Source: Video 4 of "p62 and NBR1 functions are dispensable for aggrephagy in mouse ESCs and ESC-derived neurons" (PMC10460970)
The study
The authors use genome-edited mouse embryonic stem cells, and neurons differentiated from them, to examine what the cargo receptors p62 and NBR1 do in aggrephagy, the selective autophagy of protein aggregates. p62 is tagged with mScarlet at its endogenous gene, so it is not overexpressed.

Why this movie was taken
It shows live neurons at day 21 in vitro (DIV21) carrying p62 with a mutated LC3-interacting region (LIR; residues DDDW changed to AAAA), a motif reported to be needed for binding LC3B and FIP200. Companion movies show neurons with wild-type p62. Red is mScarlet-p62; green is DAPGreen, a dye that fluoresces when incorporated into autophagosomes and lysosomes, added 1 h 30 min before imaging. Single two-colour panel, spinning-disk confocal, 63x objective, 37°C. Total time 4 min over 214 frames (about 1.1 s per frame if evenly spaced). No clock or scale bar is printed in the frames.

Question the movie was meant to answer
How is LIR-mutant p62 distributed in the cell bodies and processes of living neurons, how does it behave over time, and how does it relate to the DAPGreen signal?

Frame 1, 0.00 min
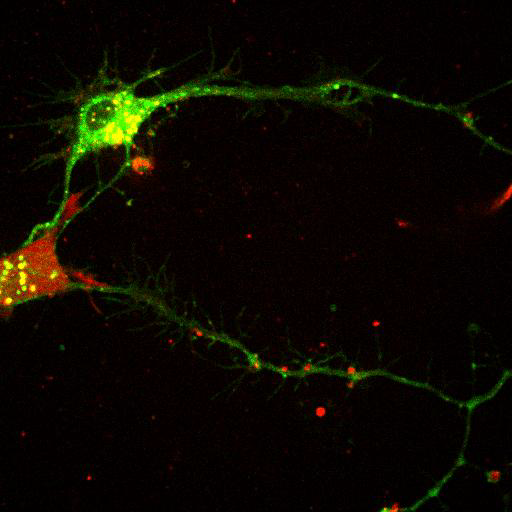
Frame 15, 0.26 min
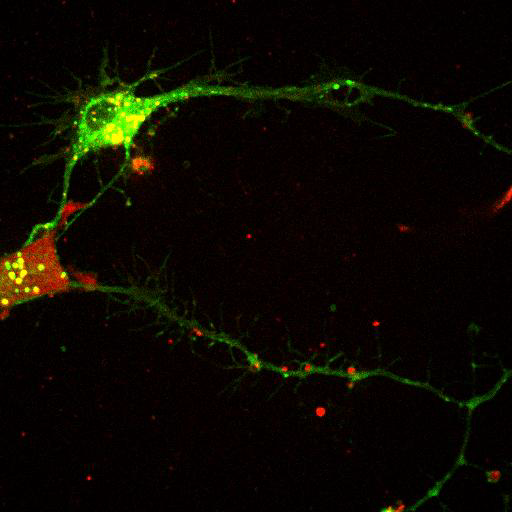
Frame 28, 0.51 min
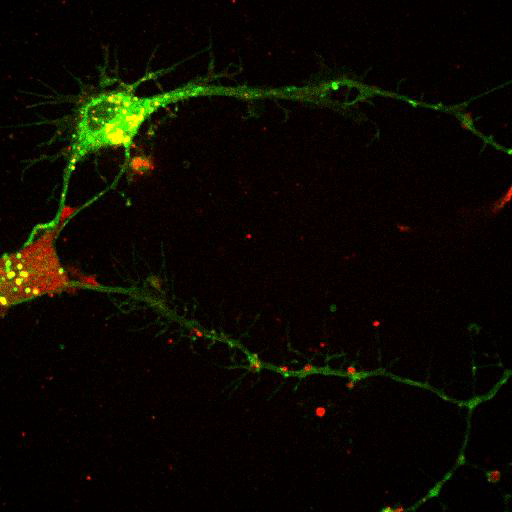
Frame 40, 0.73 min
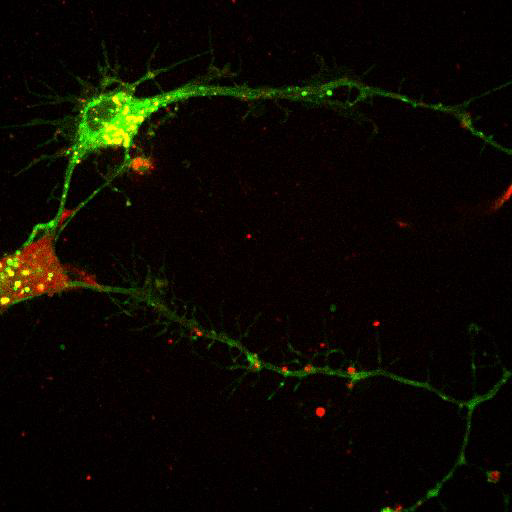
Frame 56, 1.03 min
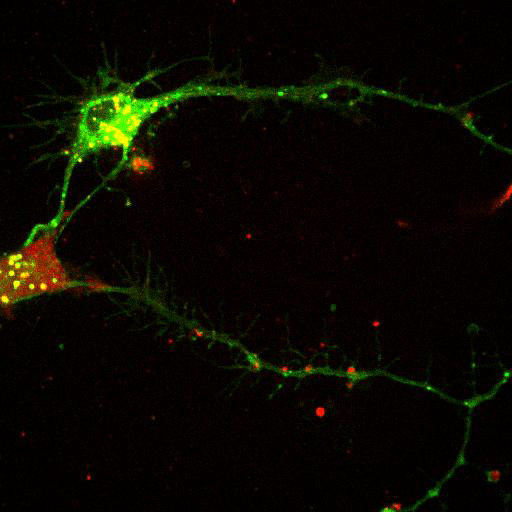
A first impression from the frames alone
LIR-mutant p62 coincides with mobile DAPGreen organelles, so it can reach or coat autophagic/lysosomal compartments. Seen: many round bodies in both somata carry both signals from the first frame, and some run, pause and reverse. In the same cells other DAPGreen organelles show little p62 signal. Established: the LIR is the motif reported to be needed for LC3B and FIP200 binding, and NBR1 binds p62 and recruits TAX1BP1, which can bring in FIP200. Inference: p62 arrives without its own LIR, through NBR1, bulk uptake or endosomal microautophagy, or it sits on the outside of lysosomes. The acid-tolerant mScarlet could also persist in lysosomes and mark past delivery rather than ongoing capture. Double-positive bodies also occur in wild-type companion movies, so their amount and position matter more than their existence.

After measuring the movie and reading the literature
Binding-defective p62 still sits in moving degradation bodies
In one movie of mouse neuron cultures, p62 that has lost its main autophagosome-binding motif shares many moving bodies with an autophagosome/lysosome dye, which the source paper already reports and reads as delivery to lysosomes.

p62 normally holds on to forming autophagosomes through its LIR motif. The first reader saw that p62 without this motif still coincides with mobile DAPGreen bodies, while other bodies in the same cells lack it. The pixels agree, in both cell bodies of this single mutant movie. Red and green fine structure correlate at 0.46-0.72 and lose this when one channel is shifted. By a guide threshold, 27 of 36 lower-soma and 49 of 76 upper-soma tracks carry both colours. Of partnered bodies that moved more than 1 um, 18 of 29 and 8 of 15 follow nearly identical paths in separately tracked colours, against 15 of 510 and 16 of 149 for unrelated tracks. Some reverse. Many green tracks, 22 of 58 and 27 of 43, have no red partner.

Crosstalk is real but insufficient for the strong bodies. Green-only cells in wild-type movies show a ratio near 0.25 and a correlation of 0.32. Yet 7 of 61 bright green tracks here are at or below 0.22, some beside bodies at 0.7-0.9, and untagged cells are almost dark in red. Neurite dots remain uncertain.

What is seen is coincidence and joint travel. That p62 is delivered, by what route, and whether it lies inside, are not tested by this movie. In stem cells, bafilomycin enlarges mutant puncta and lysates contain free mScarlet, which favours delivery and leftover acid-tolerant fluorophore. In neurons the evidence is thinner: the single blot shows little rise of mutant p62 with bafilomycin, and the free-mScarlet band in stem cells does not fall with it. Red centres are filled, but saturation leaves a thin coat possible. NBR1, TAX1BP1 and FIP200 offer a plausible bypass; neurons lacking NBR1 still show the overlap, though with an intact LIR.

Double-labelled bodies occur in all four other movies, so their existence is no mutant trait. The paper's mutant traits are larger particles and more diffuse, more abundant p62.

The paper states the finding, cites this video, and plots overlap in Fig S3A. Its "demonstrating" delivery goes further than overlap alone allows, and the quoted 60% and 80% do not clearly match the bars, where mutant overlap tends to be lower. The closest opened outside work explains persistence of mScarlet and the NBR1-TAX1BP1 link. Nothing of substance is left as new: the observation is sound, already reported, and low in novelty.

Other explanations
1. p62 coats or docks on the outside (about 15%). Against: filled red centres, half-width 2.47 px red and 2.58 px green, central dip in only 45/605; ESC bafilomycin response. For: saturation and resolution would hide a thin coat; neuronal blot shows little turnover.
2. DAPGreen crosstalk or video colour spread (about 5% for strong soma bodies; likely part of the neurite signal). For: green-only cells show R/G about 0.25 and correlation 0.32. Against: 7/61 bright green tracks at or below 0.22 in the same movie; nearly dark untagged still.
3. Autofluorescence (about 5%). Against: only faint red specks in untagged cells; equality of display levels unknown.
4. DAPGreen entering membrane-free p62 condensates (about 5%). Against: p62-KO neurons still have DAPGreen puncta (Fig S4A); that does not exclude partitioning into mutant condensates.
Limit: the lower cell is cut by the frame, has red ruffles and no identity marker; it may not be a neuron.

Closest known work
PMC10460970 (opened, source): same result, same movie, same reading. Left over here: per-body ratios and joint tracks in one movie, which is detail and not a new finding.
PMC8410870 (opened at passages): NBR1 recruits TAX1BP1 to p62 condensates; mScarlet-NBR1 signal persists in lysosomes. HAP1 cells, no LIR-mutant neurons.
PMC7737610 (abstract and passages): TAX1BP1 clusters FIP200 at NBR1 cargo, giving flux without LC3 lipidation; ATG7-knockout lines.
PMC4990988 (opened at passages): LIR-region L341V p62 enters acidic vesicles less readily, and LIR deletion strongly reduces entry; overexpressed, so it points the other way.
PMC11611905 (abstract only): TAX1BP1 arrival switches condensates to sequestration. PMC6168274, endosomal microautophagy of receptors, was not available: lead only.

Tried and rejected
Absolute ratios between movies: rejected, display and look-up tables differ. Inside versus coat by profile: undecided. Cytosol boxes in a check missed the cells; replaced in a check. My earlier statement that ratios are stable within tracks had not been measured; measured now, it holds only moderately in the lower cell (r 0.77) and not at the upper base (r 0.24). Fast neurite transport as p62 transport: not claimed, ratios ambiguous.

